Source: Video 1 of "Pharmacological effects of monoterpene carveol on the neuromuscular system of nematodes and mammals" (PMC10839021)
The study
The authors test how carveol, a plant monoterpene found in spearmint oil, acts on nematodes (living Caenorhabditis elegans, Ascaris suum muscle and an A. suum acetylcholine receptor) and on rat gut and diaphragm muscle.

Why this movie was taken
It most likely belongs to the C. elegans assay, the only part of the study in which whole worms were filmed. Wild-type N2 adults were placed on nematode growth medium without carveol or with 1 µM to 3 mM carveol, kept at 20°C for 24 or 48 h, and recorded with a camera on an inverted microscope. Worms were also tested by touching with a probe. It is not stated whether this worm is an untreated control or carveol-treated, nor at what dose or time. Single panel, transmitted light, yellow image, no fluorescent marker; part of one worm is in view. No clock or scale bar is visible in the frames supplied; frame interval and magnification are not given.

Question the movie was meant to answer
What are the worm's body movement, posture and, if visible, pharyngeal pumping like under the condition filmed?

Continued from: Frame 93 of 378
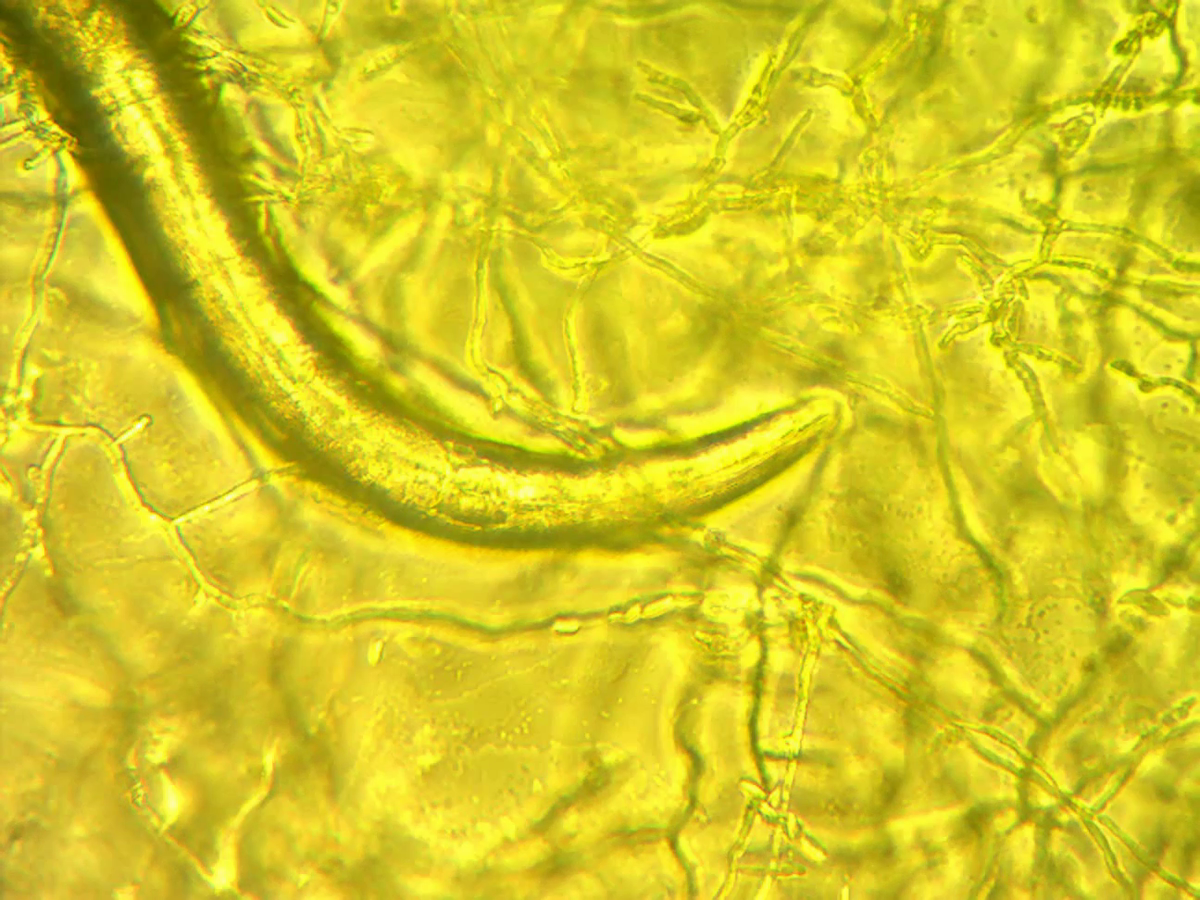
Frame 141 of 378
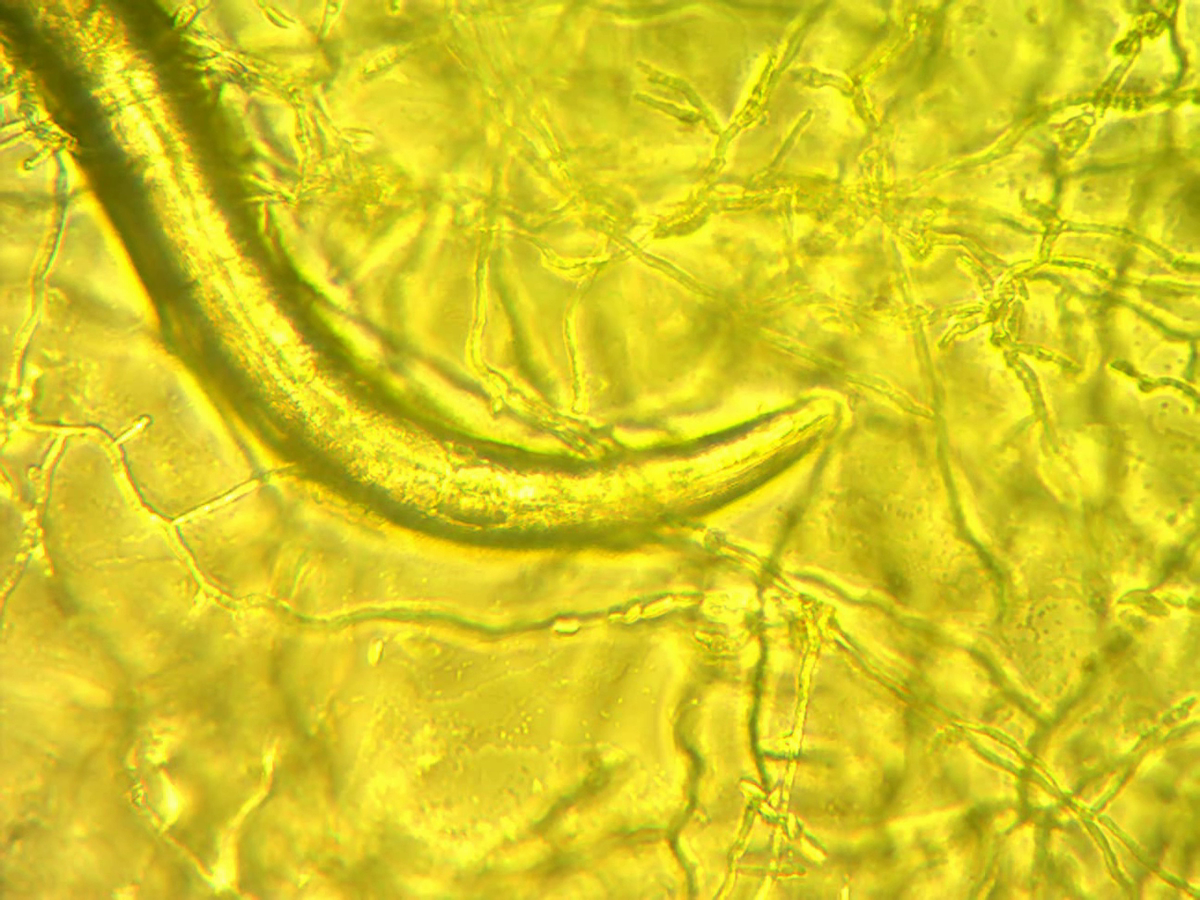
The worm remains still for the whole interval, and the light is now steady enough to trust that reading. Its bend, flanks and blunt tip hold their places, as do the gut granules and the hyphae against its cuticle, so I see neither a body-wall contraction wave nor movement of gut contents.

At ordinary video rate this adds almost two seconds, for nearly five in all. A crawling worm would draw this part along even if it is the tail, so the animal is not travelling. If this is the tail, though, the unseen head could still be foraging or pumping. The defecation contractions that would show at the tail typically come about 45 seconds apart in fed *C. elegans*, so missing one here means little.

The longer stillness fits paralysis or death better than active locomotion, but resting worms can stay still this long and entanglement remains possible. Without a touch response or known treatment, it cannot be attributed to carveol.

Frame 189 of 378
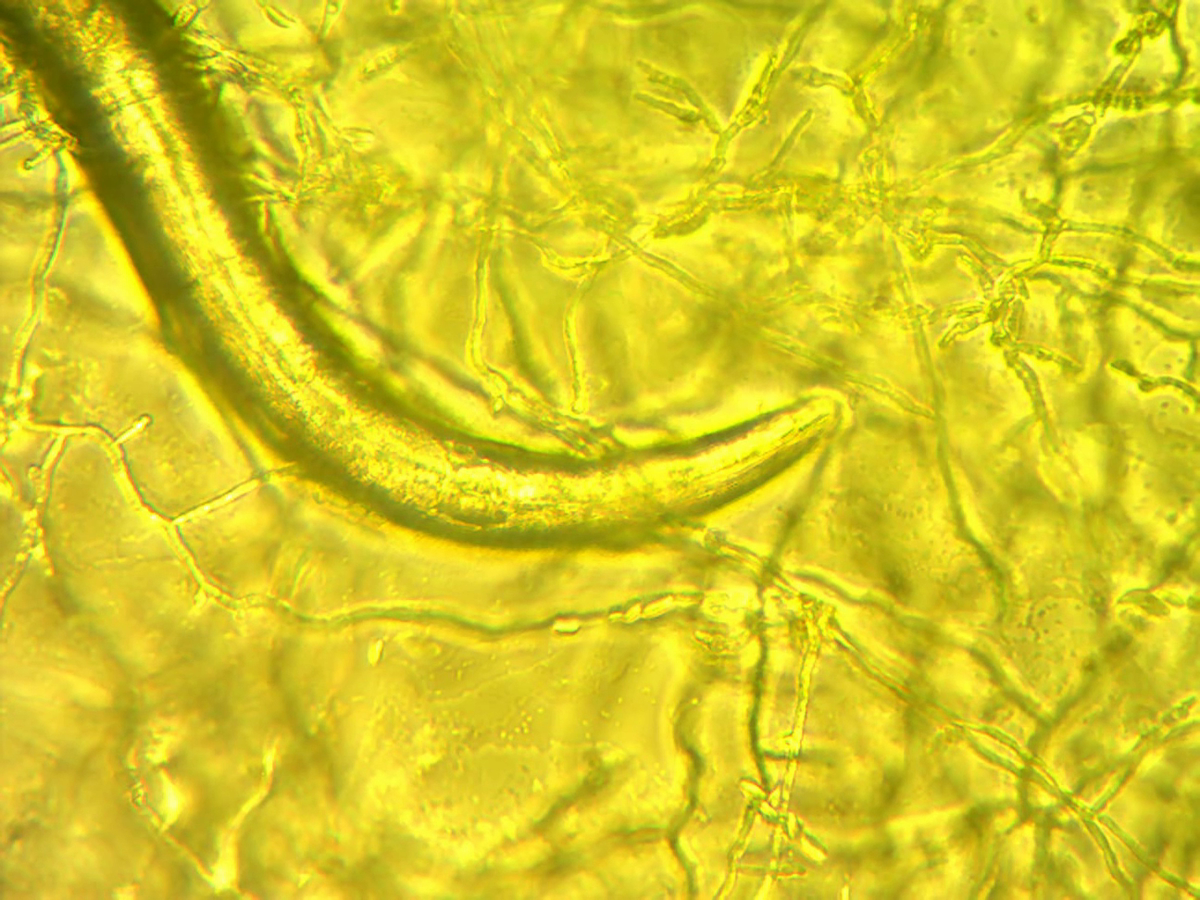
The worm's neuromuscular system again produces no visible movement: the bend, flanks, blunt tip and gut granules all stay in place through the interval. At ordinary video rate this adds about a second and a half, for a little over six in all. That makes a brief halt between bouts of crawling less likely, but it does not separate prolonged rest from entanglement, paralysis or death.

The hyphae may hold a longer record than the movie. Several meet or overlie the flanks, and a bristly cluster lies against the inner side of the bend. Hyphae typically extend by micrometres per minute or less, too slowly to show here. If these grew up to the cuticle after the worm stopped, it has probably lain still for minutes to hours, favouring paralysis or death. The worm could equally have come to rest in an existing network, and contact in projection does not prove attachment.

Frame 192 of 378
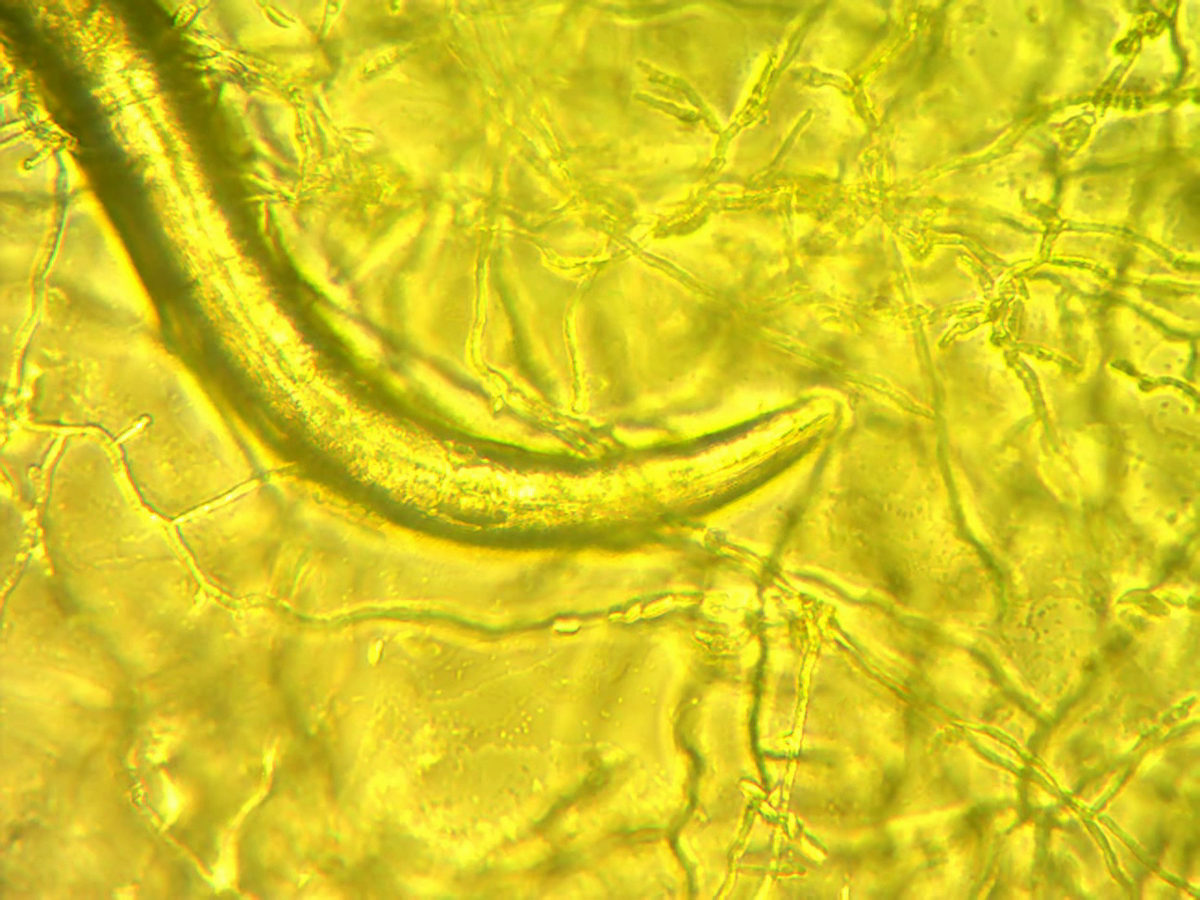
The worm's body-wall muscles stay still. Its bend, flanks and blunt tip hold their places, and neither the hyphae along its outer flank nor the bristly cluster inside the bend is tugged or pushed. The gut granules keep their arrangement, so no contents are visibly moving along the intestine.

At ordinary video rate this adds only about a tenth of a second, too short for a typical crawling wave to pass through, so it leaves rest, entanglement, paralysis and death as likely as before. The illumination is steady too, so a small change in the worm's tissues is not being hidden by the light. No probe has appeared, so the worm's ability to respond to touch remains untested.

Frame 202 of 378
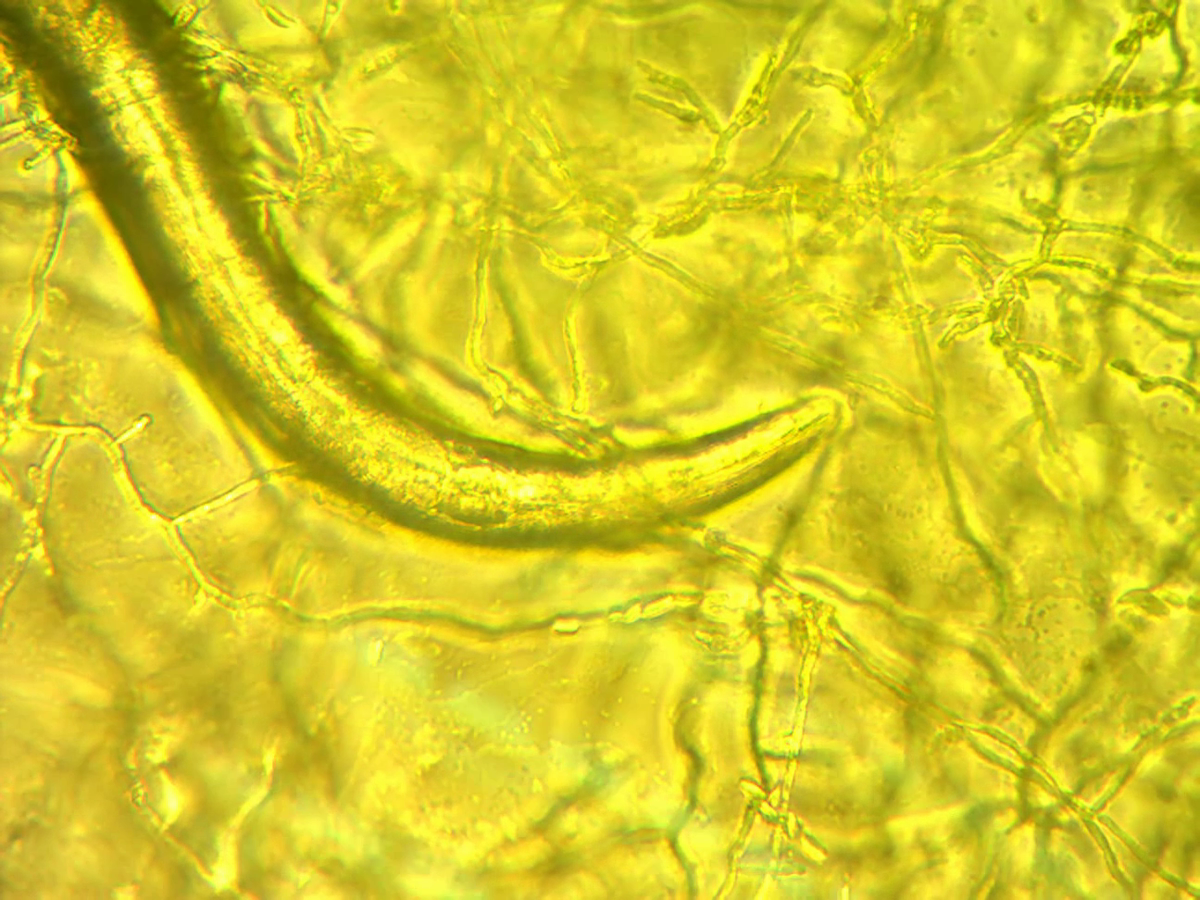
The worm's neuromuscular system still produces no visible movement. The bend, flanks and blunt tip keep their places, the gut granules hold their arrangement, and the hypha running from beside the tip is neither slackened nor pulled, as it might be if it were attached and the tip swung. At ordinary video rate this adds about a third of a second, for nearly seven in all, so rest, entanglement, paralysis and death remain unresolved.

A faint pale haze appears abruptly over the agar beyond the outer flank, away from the worm. It arrives within a frame or two, far too fast for fungal growth, and the hyphae beneath it are not displaced, so stray light or something out of focus is more likely than material released by the worm. Nothing recognisable as a probe touches the cuticle, so this is not a touch test the worm failed.

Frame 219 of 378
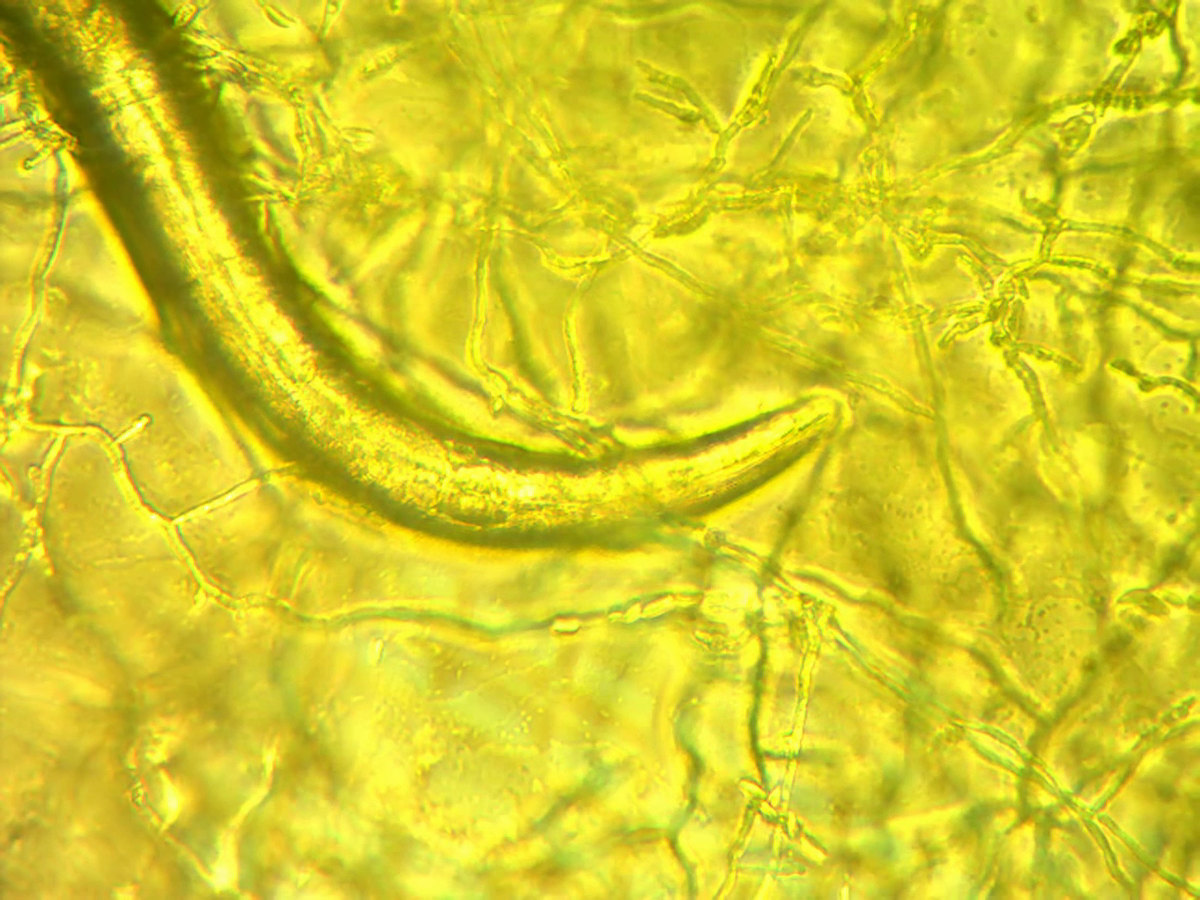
The worm's body-wall muscles again produce no visible movement: the bend, flanks, blunt tip and gut granules all keep their places. At ordinary video rate this adds a little over half a second, for more than seven in all, so it lengthens the stillness without separating deep rest from entanglement, paralysis or death.

The haze beyond the outer flank spreads into parallel rows of regularly spaced patches, while the hyphae and small particles beneath it stay in place. Fluid or material released by the worm would not form such a grid and would probably have carried loose particles along, so this is stray light, probably the out-of-focus reflection of a patterned source. It is not a probe: no edge or shaft is recognisable, and neither cuticle nor hyphae are pushed. The worm's mechanosensory neurons have therefore received no visible touch, and its stillness is still not a failed response.

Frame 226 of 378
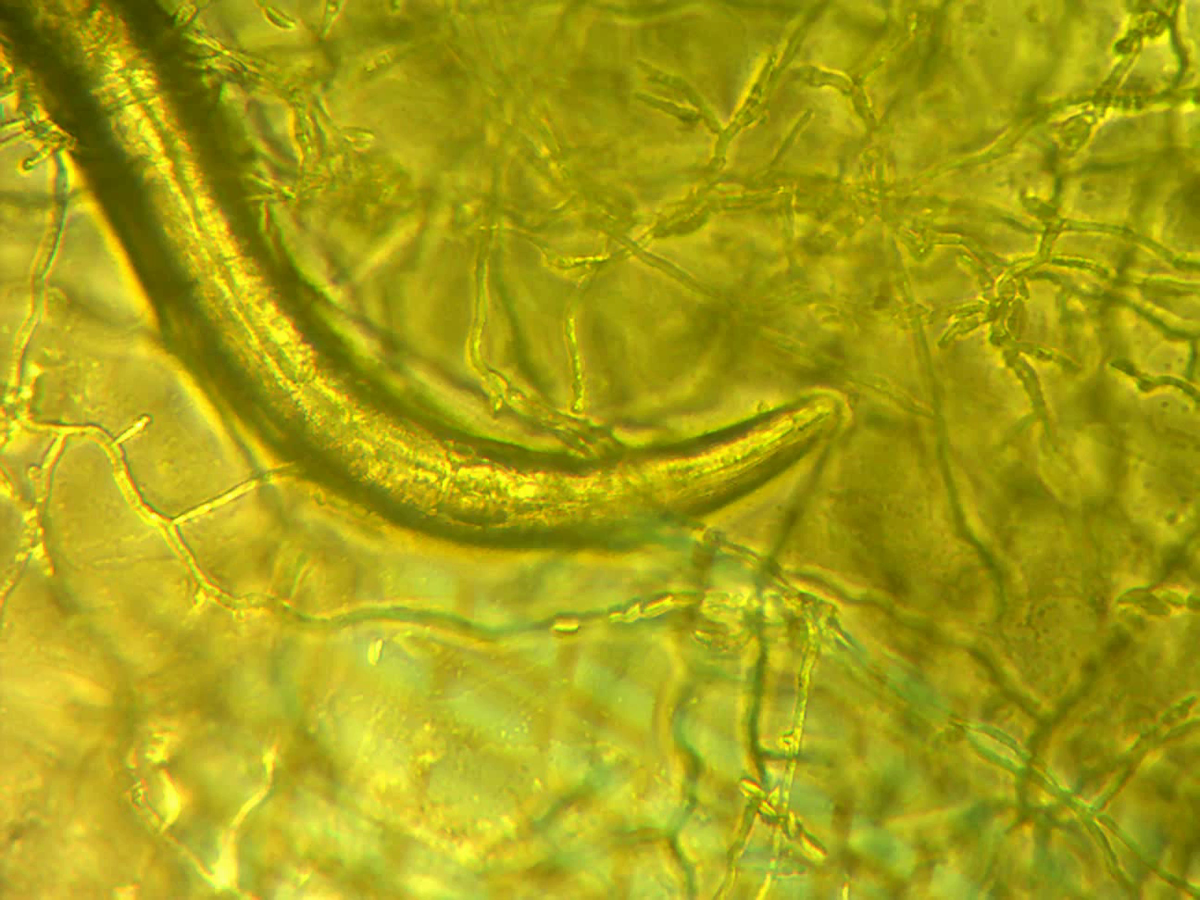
The worm's body-wall muscles remain visibly inactive: the bend, flanks and blunt tip hold their places, and the hyphae beside them are neither pulled nor pushed. The lengthwise line and granules of the gut stand out better only because there is less glare; their arrangement is unchanged, so no contents are being moved along. At ordinary video rate this adds about a quarter of a second, for about seven and a half in all, and leaves rest, entanglement, paralysis and death unresolved.

The light falls in steps, first well beyond the tip and then across the worm, while the agar off the outer flank stays lit. A shade advancing over the animal from one side fits an out-of-focus object moving through the light path, as in the earlier dimming. It could be an approaching probe or the hand that holds it, but nothing indents the cuticle or shifts a hypha, so the worm's touch response is still untested.

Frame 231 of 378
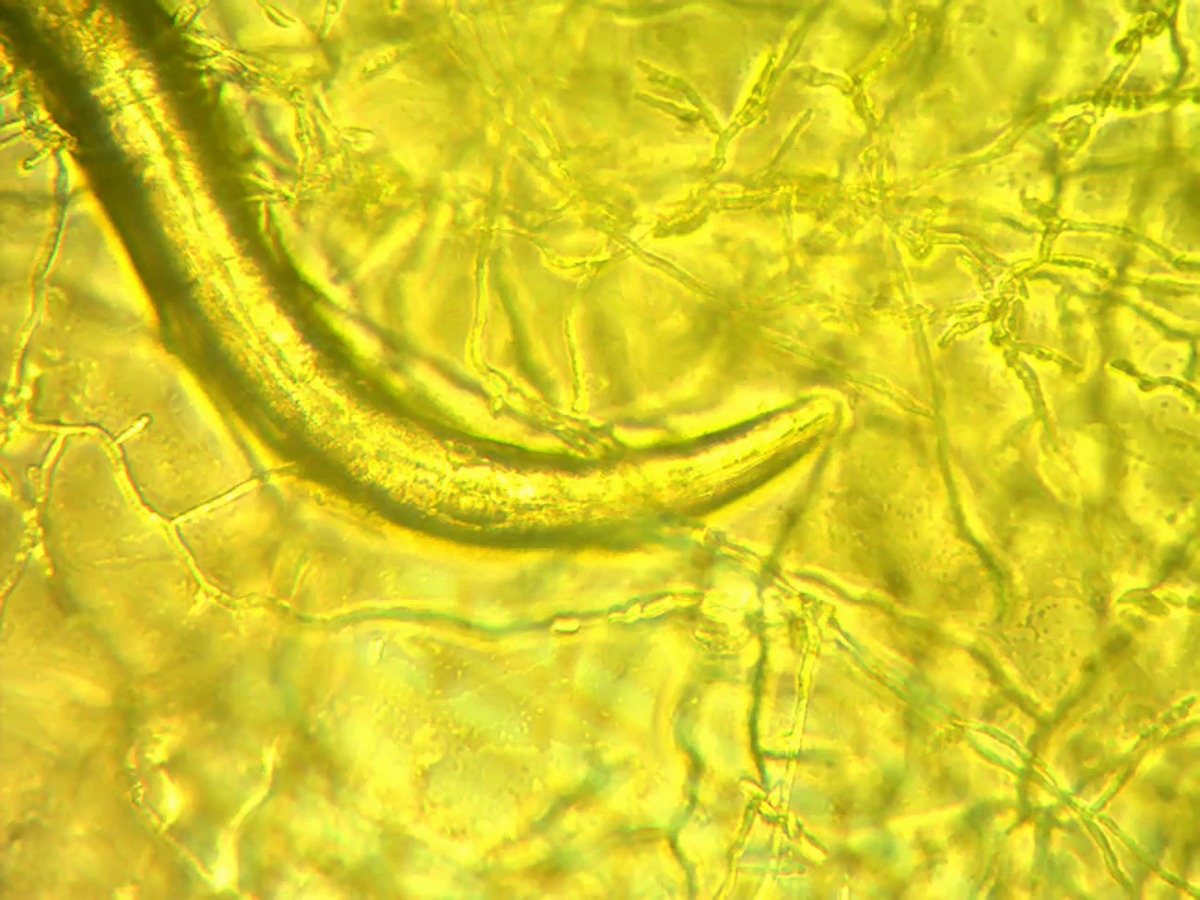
The worm's body-wall muscles still produce no visible movement. Its bend, flanks, blunt tip and gut granules hold their places, and the hypha meeting the outer flank is neither pulled nor slackened. At ordinary video rate this adds less than a fifth of a second, so rest, entanglement, paralysis and death remain as open as before.

In the last frame light returns abruptly, mostly beyond the tip and inside the bend, where it had just been lost, so the paler gut does not mean that the intestine has cleared. The return is by about half on that side and almost nothing off the outer flank, which an exposure change alone would not produce; it fits shade lifting as an out-of-focus object moves away. If the object was a probe, it has not visibly pressed on the cuticle or hyphae, so the worm's touch neurons, motor circuit and muscle are still untested.

